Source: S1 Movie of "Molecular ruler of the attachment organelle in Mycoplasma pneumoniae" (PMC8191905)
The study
Mycoplasma pneumoniae is a small wall-less bacterium with a polar extension, the attachment organelle, used for adhesion and for gliding over surfaces. The authors engineer the coiled-coil regions of one of its proteins, HMW2, and examine organelle length and cell movement.

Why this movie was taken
It is a wide view of the reference ("standard") strain in the motility assay. This strain is an hmw2-disrupted mutant (NA7) given full-length hmw2 tagged with mCherry and EYFP; no fluorescence is shown here. Cells were passed through a needle and filtered to obtain single cells, then placed in a flow chamber whose glass was pre-coated with buffer containing horse serum that had not been heat-inactivated. Grey-scale optical microscopy (the paper uses phase contrast for gliding speed), single panel, at room temperature (25°C) without stage heating. Field 41.6 × 31.2 µm, about 65 nm per pixel. The printed clock runs from 0.0 to 19.9 over 200 frames; its unit is not printed, but is probably seconds.

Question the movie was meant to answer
Under these conditions, do the cells on the glass change position, and if so, how?

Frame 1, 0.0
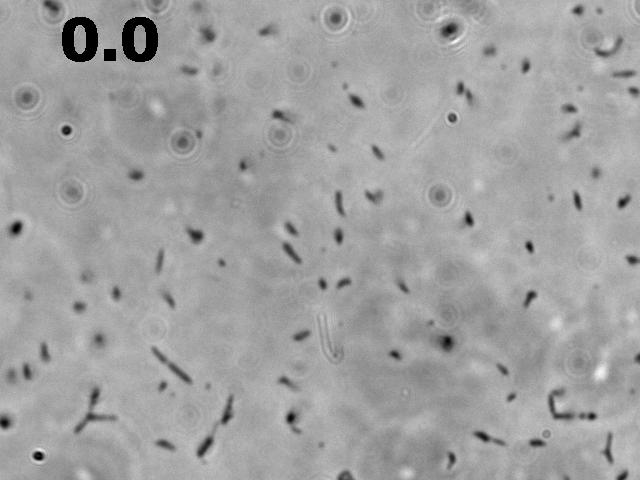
Mycoplasma pneumoniae has no cell wall, so an internal protein skeleton must shape its membrane-bound body and the attachment organelle at one pole. Around that organelle, adhesin complexes of P1 and P40/P90 bind sialylated sugars; here, serum glycoproteins coating the glass presumably supply them. In earlier work, cells glide with the organelle leading, probably as the adhesins repeatedly bind, pull and release while the internal core transmits force or movement. HMW2, a long coiled-coil protein, is a major component of that core, and losing it disrupts the organelle. This strain has tagged full-length HMW2 restored, so the movie tests whether its cells move over the glass and provides the reference for altered HMW2 lengths.

At clock 0.0 the cells lie sparsely and point in many directions, with no shared alignment. Most are separate, elongated bodies roughly 1–2 µm long, and some taper toward one end; a few form linear, L- or Y-shaped groups, which may be touching cells, incompletely separated daughters or branched cells. Sharply focused cells are probably on or near the glass, while blurred ones may lie above it. The organelle is not clearly resolved, so I cannot assign a front to most cells, and one frame cannot distinguish gliding from stationary attachment.

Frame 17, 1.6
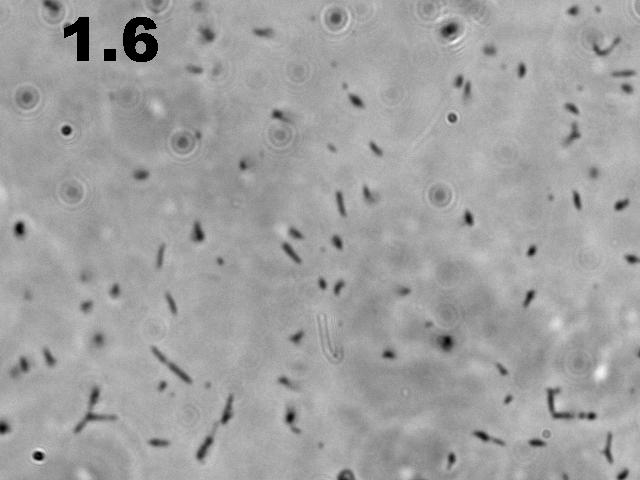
Many of the single cells are now gliding: they shift about 0.3–0.5 µm in different directions while neighbours stay put. Flow would carry loose cells one way and Brownian jitter would reverse direction between moments, whereas these shifts build up steadily, so self-propulsion on the glass fits best. If the clock is in seconds, the faster cells make roughly 0.2–0.3 µm/s, slow enough for adhesins to step while the cell stays bound.

Several cells advance roughly along their long axis, as expected if a polar organelle pulls. Others turn as they travel, and one wedge-shaped cell near the central-left of the field swings its narrow end around while its broad end barely shifts, perhaps because it is held there. The Y-shaped group, the end-to-end pairs and some single rods hardly move. Multiple organelles pulling against each other could hold the groups, but inactive or firmly stuck cells would look the same.

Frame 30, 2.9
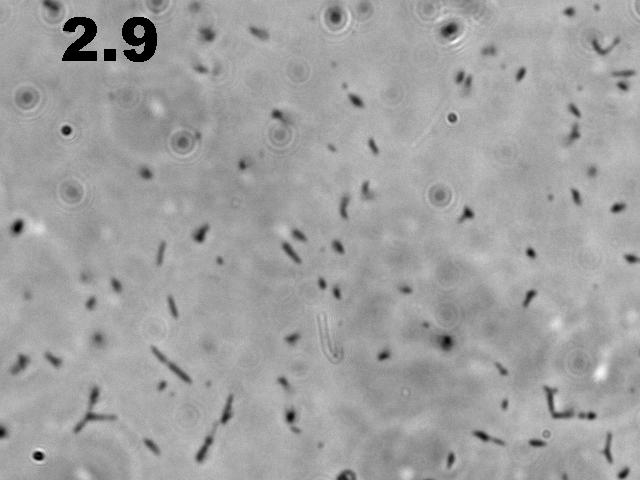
Gliding continues at about the same pace, with many single cells covering another 0.2–0.35 µm in this interval, still in unrelated directions. The clearest new feature is turning: the wedge-shaped cell points the same way until about 2.5, then swings its narrow end around by 2.7–2.9 while its broad end stays nearly in place. Near the centre, a straight rod bends as its upper end moves sideways and its lower end shifts only slightly. One end of a cell can therefore move while the rest lags or stays held, and the wall-less body yields. Whether the swinging end pulls, or is a slack tail that follows a pull at the held end, cannot be told because the organelle is not resolved; thermal swinging about a single attachment could also turn a cell.

At the far left, a blurred cell sharpens by about 2.4 beside a neighbour, as a cell settling onto the glass would, and the two come into contact or overlap, which does not imply fusion. The Y-shaped group and end-to-end pairs still barely move, so drift of the whole field cannot explain the movement.

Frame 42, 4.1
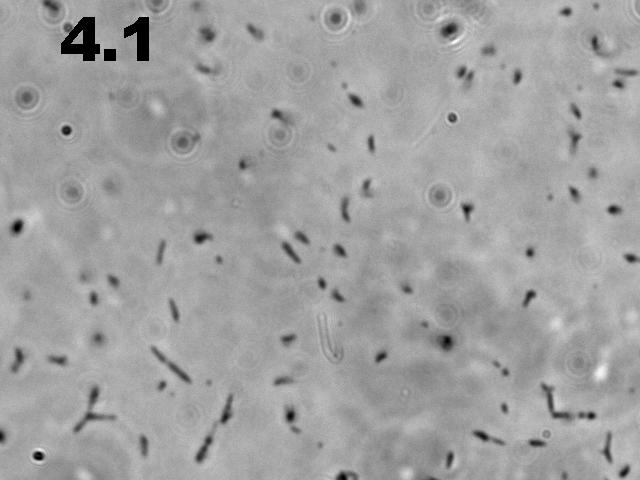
At least one cell has probably lost its hold on the glass. About 5 µm from the wedge-shaped cell, above and to its left, a compact cell stays almost in place until about 3.2, then blurs and travels some 2.4 µm leftward by 4.1, several times faster than the gliders. Going out of focus while speeding up fits the adhesins releasing and the cell floating off by diffusion or slow flow, although it may already have been only loosely held. This contrasts with gliding, in which cells stay in focus near the surface and creep, here by about 0.2–0.4 µm in unrelated directions.

Turning is widespread: the wedge-shaped cell swings its narrow end from oblique to level around its broad end, and several single rods and a three-lobed cell also reorient. Such pivoting probably means that attachments hold one part while another moves, by organelle traction or thermal swinging. The large Y-shaped group remains in place.

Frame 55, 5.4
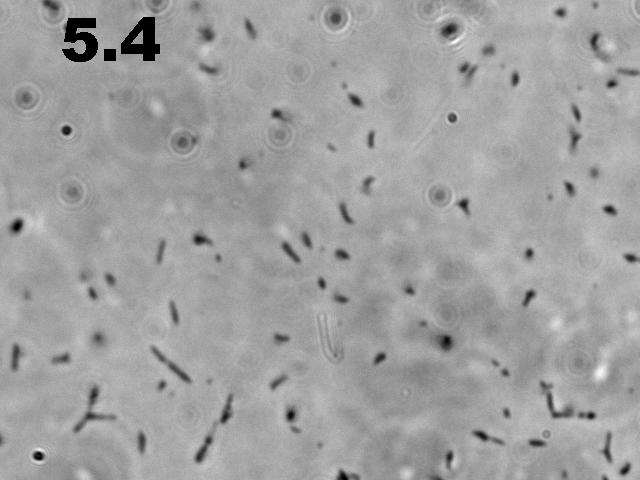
The cell that let go has left the glass but is probably still hovering close above it. Its blurred outline fades by about 4.4, a similar blur reappears roughly 1 µm away at 4.9–5.2, and that one fades again by 5.4. A glider would stay in focus, so this supports lost adhesion. Each reappearance is close enough to the last sighting for one diffusing cell, though the gaps leave the identity unproved.

The bound cells keep gliding, many single ones advancing another 0.25–0.4 µm in unrelated directions. Near the centre, a short rod turns steeply and moves away from a longer parallel neighbour that stays fixed. Such different behaviour side by side argues against flow and suggests that each cell's own adhesins and organelle set its movement.

Cell bodies keep yielding. The central rod grows more curved, while the two touching cells at the far left straighten into one line. The wedge-shaped cell's narrow end tips down from level by about 4.8, then holds. Traction at one end against drag or attachment elsewhere probably causes this, although thermal swinging remains possible. The Y-shaped group and long end-to-end pairs still stay put.

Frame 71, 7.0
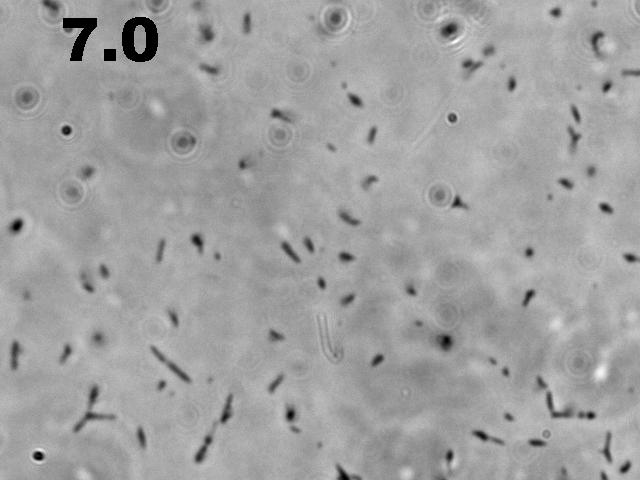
A cell attaches. Near where the released cell was last seen, a faint blur reappears at 5.7–6.2, fades, returns at 6.6 and within about 0.3 clock units sharpens to the contrast of the bound cells, then holds its place by 7.0. Such a quick capture fits adhesins of a hovering cell catching the glass. It is probably the same cell rebinding nearly 4 µm from its old site, since no gap between sightings exceeds what one diffusing cell could cover, though it is lost from view in between.

Surface-bound cells keep gliding, and their turning continues. At the left, one small cell steadily covers about 0.6 µm, roughly 0.4 µm/s if the clock is in seconds, somewhat faster than my earlier estimate for the quicker gliders. Others travel in unrelated directions, while the Y-shaped group and long end-to-end pairs stay put.

The wedge-shaped cell swings its narrow end from obliquely down to nearly straight down, mostly after 5.9, with its broad end still almost stationary. A single rod at the far left turns from level to steep, and the three-lobed cell rotates too. Sustained turning in one direction favours traction over random thermal swinging, without excluding it. The central curved rod lies more level as its lower, curled tip moves ahead and the rest follows.

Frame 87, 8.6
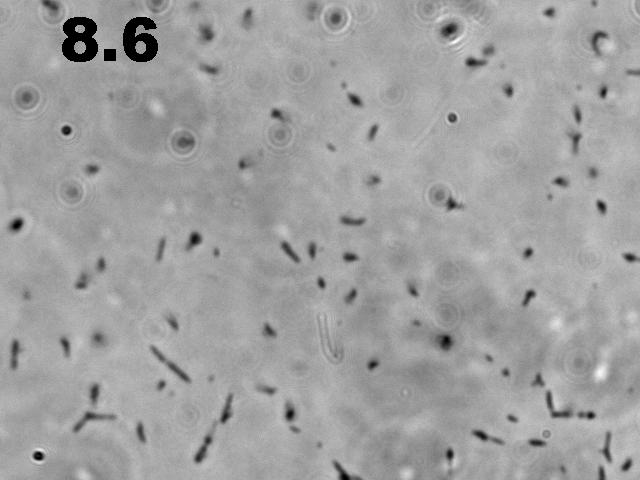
Gliding continues, and pivoting persists in one direction. The wedge-shaped cell keeps sweeping its narrow end the same way, past straight down to obliquely down and left, while its broad end shifts little. Its turning since the first frames has been mostly one-way, which strengthens the case for traction over thermal swinging. Below the centre, a single rod swings progressively from steep through upright to nearly level as its middle shifts about 0.6 µm. A leading organelle can probably reorient the whole body this way, although which end leads remains unresolved.

The cell that had just reached the glass above the left-hand group stays in focus, turns level and advances only about 0.3 µm, the pace of its bound neighbours. Its wandering has stopped, so its adhesins have probably caught, and it appears to glide soon after binding.

The large Y-shaped group comes apart. Its upper arm turns more upright, its link to the junction thins at about 8.1 and a gap is visible by 8.5, while the other two arms stay put. That arm is therefore a separate cell or a daughter pulling away under its own traction.

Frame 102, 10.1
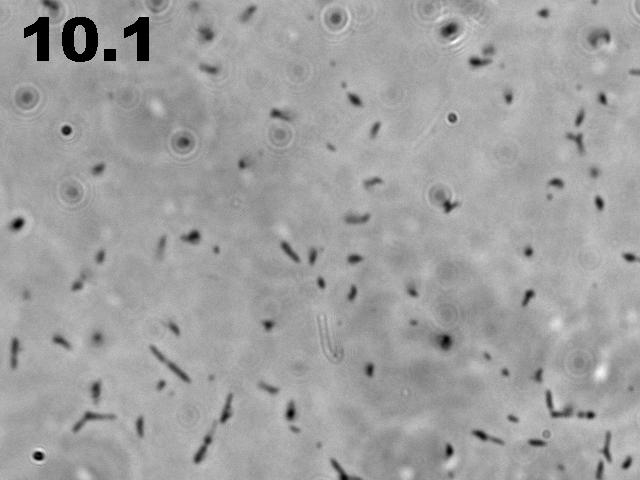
Cells held at one part still appear to be turned by traction, while other cells glide on. The wedge-shaped cell swings its narrow end from obliquely down and left to almost level, its broad end nearly fixed. Since about 4.1 it has made roughly a half-turn, nearly all one way. Thermal swinging should reverse more often, so a working organelle is the better guess. Its place is open: in the study's close-up companion movie, gliding cells lead with the denser end and trail a paler one, so the pale narrow end here may be a tail swept round by traction at the broad end. At the far left, a rod turns from steep to shallow as its upper end advances about 0.5 µm.

Above the left-hand group, a slightly blurred cell creeps about 0.4 µm and tilts, at a pace matching the gliders. Slight blur therefore need not mean a free cell. A rod left of the wedge-shaped cell fades at its lower end by 10.1; that end may be lifting off the glass, though detachment is not shown.

The large group's upper arm remains distinct from its two fixed arms, and the long pairs stay put.

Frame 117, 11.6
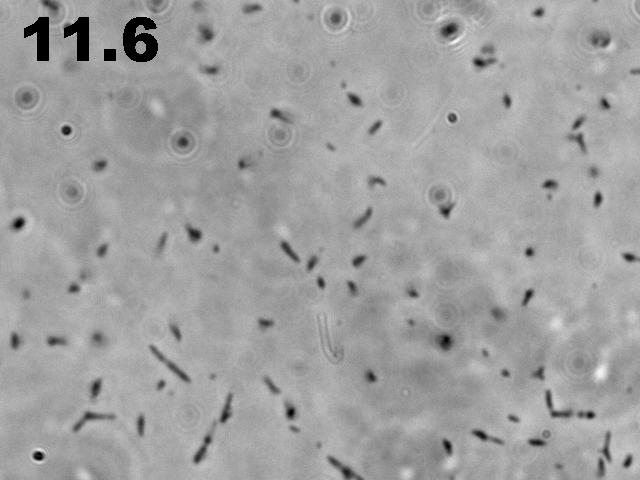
One of two touching cells probably lets go at the far-left edge. The long rod there is the pair that came together earlier; its lower member fades in place between about 10.2 and 10.7 while the upper stays dark and sharp. Adhesins of the lower cell releasing explains this better than one rod lifting an end, because the upper cell keeps its own outline and, from about 11.7, starts to turn and move. Contact with a partner may have held it back until then.

The other attached cells keep gliding and pivoting. The wedge-shaped cell's narrow end passes level and climbs to point obliquely up and left around the nearly fixed broad end. Its mostly one-way rotation now exceeds a half-turn, further favouring traction over thermal swinging, although the organelle remains unresolved. Near the centre, the curved rod turns from level to oblique mainly between 10.1 and 10.8, then slows. Uneven turning could reflect attachments catching and releasing, but the adhesins themselves are not visible. The rod beside the wedge-shaped cell, whose lower end had faded, has not detached.

The large group's upper arm tilts across a clear gap from its two fixed arms, supporting a separate cell that moves independently.

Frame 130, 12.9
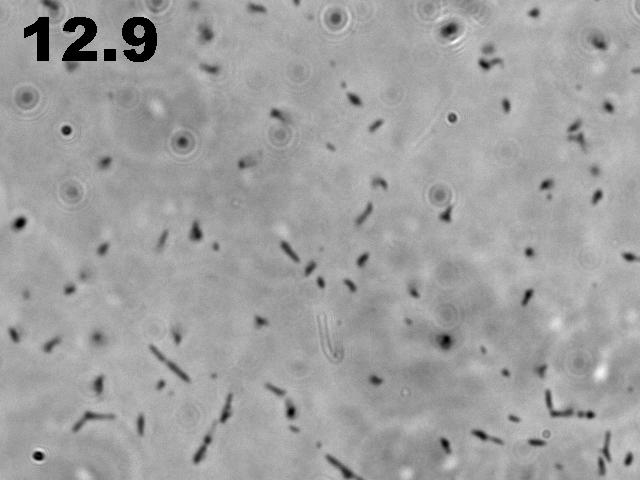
The central rod shows a held front and a loose rear. Its upper end stays dark and in focus while its trailing half blurs at about 12.0–12.6 and sharpens again by 12.9, the body straightening and steepening as it does. Adhesins at the leading end probably hold and pull while the wall-less rear lifts, swings round and settles; its bend is therefore reversible.

The bound cells keep gliding and turning at much the same pace, and the wedge-shaped cell's narrow end passes from obliquely up and left to straight up while its broad end barely shifts, making roughly three-quarters of a turn since about 4.1, nearly all in one direction. Traction around a held point still explains this better than thermal swinging, whichever end carries the organelle.

Elsewhere, the slightly blurred cell above the left-hand group creeps another 0.4 µm or so, while a rod farther left turns from level to oblique. The large group's upper arm turns nearly upright and stays clear of the two fixed arms, which along with the long pairs remain in place.

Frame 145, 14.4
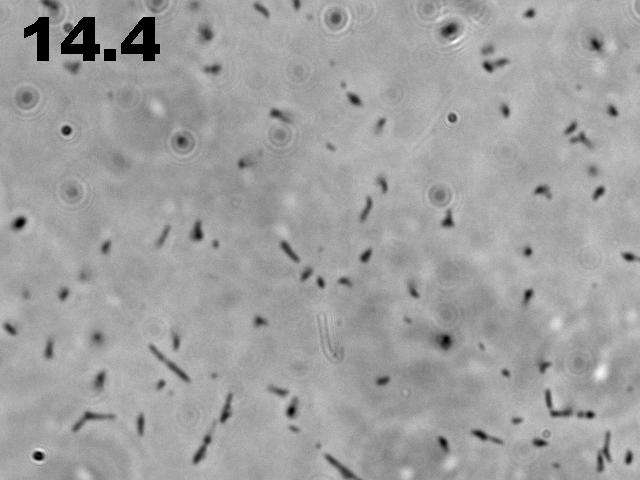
Another loss of grip on the glass follows. The compact cell well above the left-hand group is the one that bound there just before 7.0 and then crept at gliding pace, about 0.2–0.3 µm per clock unit. It stays dark and compact until 13.9, blurs almost in place by 14.2, then spreads into a faint, shifting blur by 14.4. Rising out of focus before being displaced fits adhesins releasing and diffusion or slow flow taking over. Because this cell was seen to arrive, glide and leave, its binding to the glass was reversible; if it was also the cell released at about 3.3, it has now let go twice. Why it let go is not visible. In other work, M. pneumoniae cells often detach spontaneously in ordinary medium, and added gelatin reduces this (PMC11984735).

The wedge-shaped cell has nearly stopped turning, its narrow end still close to straight up. Its attachments may have caught, or traction may have paused. Other bound cells remain active: a far-left rod swings from oblique to upright, the central rod bends again as it steepens, and the three-lobed cell rotates. The two fixed arms and long pairs stay put.

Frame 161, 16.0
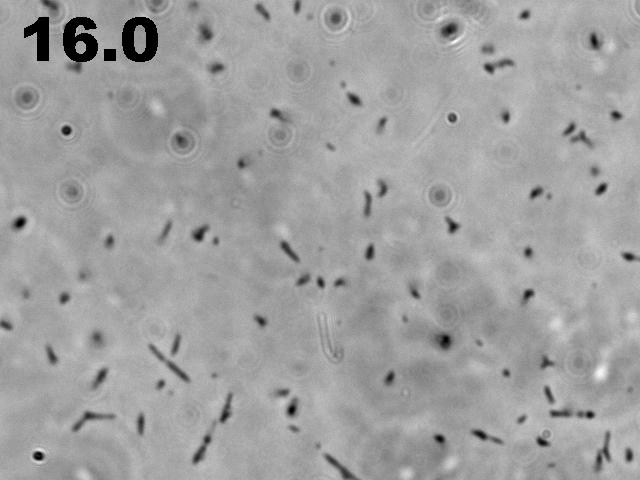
Traction on the wedge-shaped cell has probably resumed. Its narrow end stays close to straight up until about 14.9, then swings to obliquely up and right by 16.0 while the broad end barely shifts. The direction is the same as before the pause, so the cell is close to a full circle since about 4.1. Intermittent traction beside a persistent anchor fits this better than thermal swinging, which should reverse more often.

The cell that lost its grip fades from view by about 15.2, supporting detachment. Bound cells keep gliding about 0.3–0.5 µm in unrelated directions, and several short rods turn markedly, while the central curved rod becomes more upright.

Gliders cross obstacles and leave partners. At the right, an arched cell clears a small particle that has sat there alone since the first frame; the cell reached it only at about 13.3, so this is a glider passing debris or a stuck fragment and not daughters parting. In an L-shaped group, by contrast, the upright rod that had touched the fixed row from the start draws away from about 15. It may be an independent cell or a daughter; division is not shown.

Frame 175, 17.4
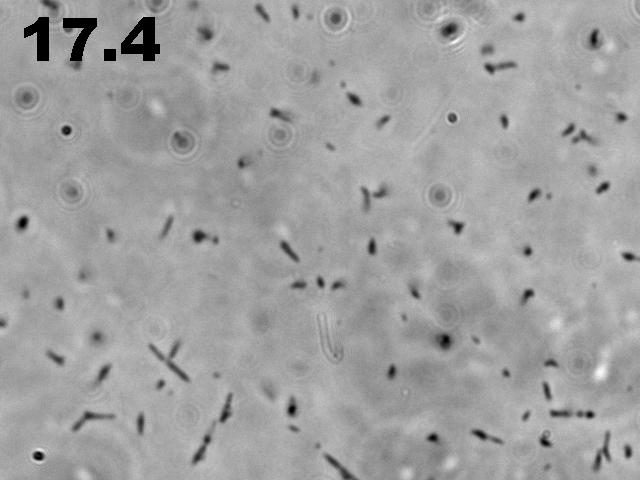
Two more cells probably lose their hold on the glass. Both, one below the centre and the other just above a dark upright cell near the bottom, stay compact until about 16.9, then blur by 17.2. The lower one, displaced by about 1 µm, leaves only a smear by 17.4, while the other blurs almost in place. Rapid defocus fits adhesins letting go. The dark upright neighbour stays put, so release looks cell-specific, though a local disturbance could have contributed.

The wedge-shaped cell sweeps its narrow end from obliquely up and right to level, completing about one full turn since 4.1. Apart from the pause, one-way traction around a persistent anchor remains the best explanation.

Gliders also run into neighbours. Near the centre, a short bent cell swings toward level and comes into contact with the adjacent curved rod at about 16.8, as that rod bends again. At the left, a single rod that has been gliding toward a long stationary pair reaches the pair's middle at about 16.8 and makes a new Y. The pair does not move, so the outline of a branched cell can arise by collision. The arm that left the original Y glides on, another 0.2 µm or so farther from its two fixed partners.

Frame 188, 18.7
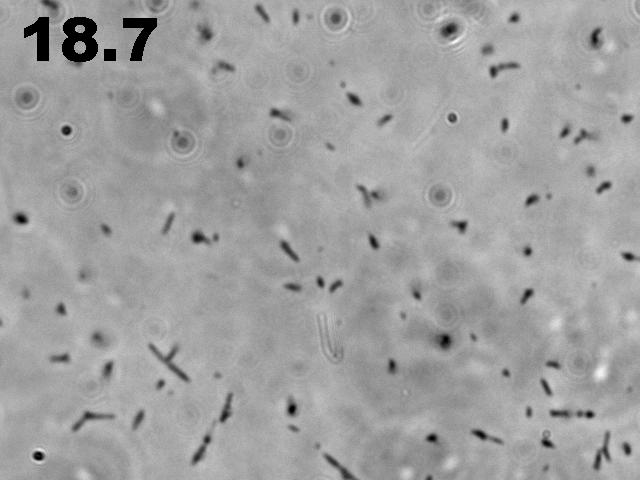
Traction keeps moving and turning the attached cells. The wedge-shaped cell's narrow end passes level and dips slightly below it, beginning a second lap in the same direction around the nearly fixed broad end. Near the centre, a short rod advances about 0.4 µm roughly along its own axis, as a polar organelle pulling from one end would produce, while a fixed neighbour stays beside it. At the far left, a dark compact cell rotates from steep to beyond level, mostly before 18.0.

A stalled cell starts again: beside the two fixed arms, an upright rod that has stood nearly still since about 10 tilts and moves off by 18.2. Standing still can therefore be a pause and not a lasting loss of motility. In other work, M. pneumoniae cells stop gliding while they duplicate the organelle (PMC2759538), but nothing here shows that this cell did so.

The former upper arm of the large group glides another 0.5 µm away from its fixed partners, and the rod that met the long pair stays pressed against it. Both released cells fade by about 18.4, and a faint blur lingers near the lower one's old place, supporting detachment. The long pairs remain fixed, so adhesion without gliding persists alongside active movement.

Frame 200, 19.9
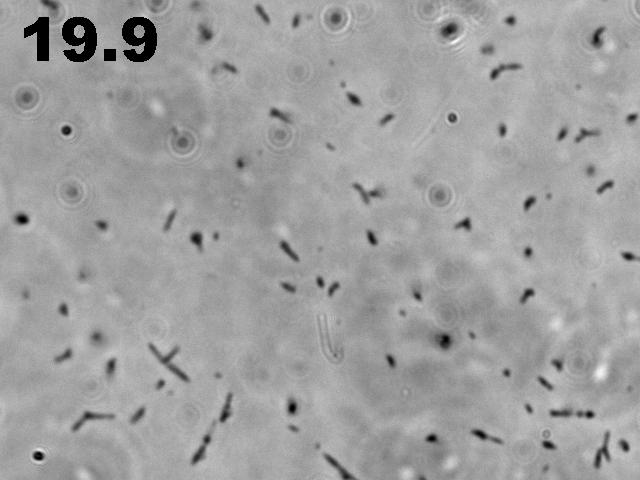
Traction continues to the end of the movie and has carried the wedge-shaped cell a quarter-turn into its second lap: its narrow end swings steadily from just below level to nearly straight down, with the broad end almost fixed. About one and a quarter turns since 4.1, interrupted by one pause, strongly favour a working organelle over thermal swinging, though the organelle is never resolved and could lie at either end.

Other single cells advance about 0.2–0.4 µm in unrelated directions, and several turn: a far-left rod tips from level to oblique, a rod at the lower right flattens from steep, and the three-lobed cell rotates. The arm that left the large Y at about 8.5 now lies nearly 2 µm from where it parted, clear of its two fixed partners. The rod that met a long pair remains against it, and the long pairs remain in place.

So many reference cells with restored HMW2 do move, by creeping or pivoting while attached; others stay stuck, and a few let go. How HMW2 length affects this needs comparison with the engineered strains.

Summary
*Mycoplasma pneumoniae* is known to bind sialylated sugars, here presumably on serum glycoproteins, through P1–P40/P90 adhesins around a polar organelle whose core contains HMW2. Repeated binding and release probably pull the cell forward. From the first interval, many restored-HMW2 cells glide at roughly 0.2–0.4 µm per clock unit in unrelated directions, while others stay fixed. The farthest single cells end about 4.3 µm from where they began. Wall-less bodies bend and straighten under load: the central rod follows its leading tip, and its rear half briefly lifts out of focus at about 12.3. A wedge-shaped cell, held near its broad end, makes about one and a quarter turns in one direction between 4.1 and 19.9, pausing around 14.

Attachment is reversible. One cell lets go at about 3.3, hovers, and probably the same cell rebinds at about 6.8, glides, and lets go again at about 14.1. A member of a touching pair probably releases at 10.2–10.7, and two more cells do so from about 17. Groups also change: the large Y loses its upper arm at about 8.5, and a different rod makes a new Y by meeting a long pair at about 16.8.

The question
Yes, many cells change position, and the movie answers this clearly. Single cells follow persistent straight or curved paths in different directions beside stationary neighbours, which argues against flow, stage drift and simple Brownian motion. The whole field drifts by only about 0.2 µm. Cells also pivot around a held part, and a few leave the surface.

How they move is answered only partly. Steady creeping while near focus fits gliding, and the pace is close to the 0.33 µm/s reported for strain M129 on sialylated glass (PMC8498583) if the clock is in seconds. The organelle and adhesin cycling are not resolved. Most gliders are somewhat denser in front, and the three cells in the study's close-up companion movie all lead with a denser end, but density is an indirect marker. This movie also cannot show what HMW2 length contributes; that needs the engineered strains.

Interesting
First, many cells follow curved tracks, in both rotational senses, and at the left, near the centre and below the centre some travel most or all of a loop about 1 µm or more across. Organelle angle could steer them: in *M. genitalium*, losing the relative of P65 changes gliding direction, and P65 may set the organelle's angle to the cell (PMC4923136). I am sure of the curvature but not its cause. Uneven anchoring could also turn cells, and the wedge-shaped one might be more than one cell. Tracking with labelled organelles would test whether organelle angle predicts turning.

Second, moving cells leave stationary partners: the Y's upper arm by 8.5 and an L-group's upright rod by about 15. In other work, a resumed pull by the old organelle helps carry daughter poles apart (PMC2759538). The parting is clear, but the kinship is uncertain, because collisions make similar shapes here and one touching pair travels together throughout. Following divisions with a membrane label would test this.

Third, gliding cells detach abruptly. Adhesion may fail when few adhesins are bound; in other work, free sialyllactose releases gliding cells but not non-gliding ones (PMC8498583). I am fairly confident of release but not its mechanism. Varying the sialylated-sugar density should change its frequency, and would show whether moving cells let go more often than stuck ones.

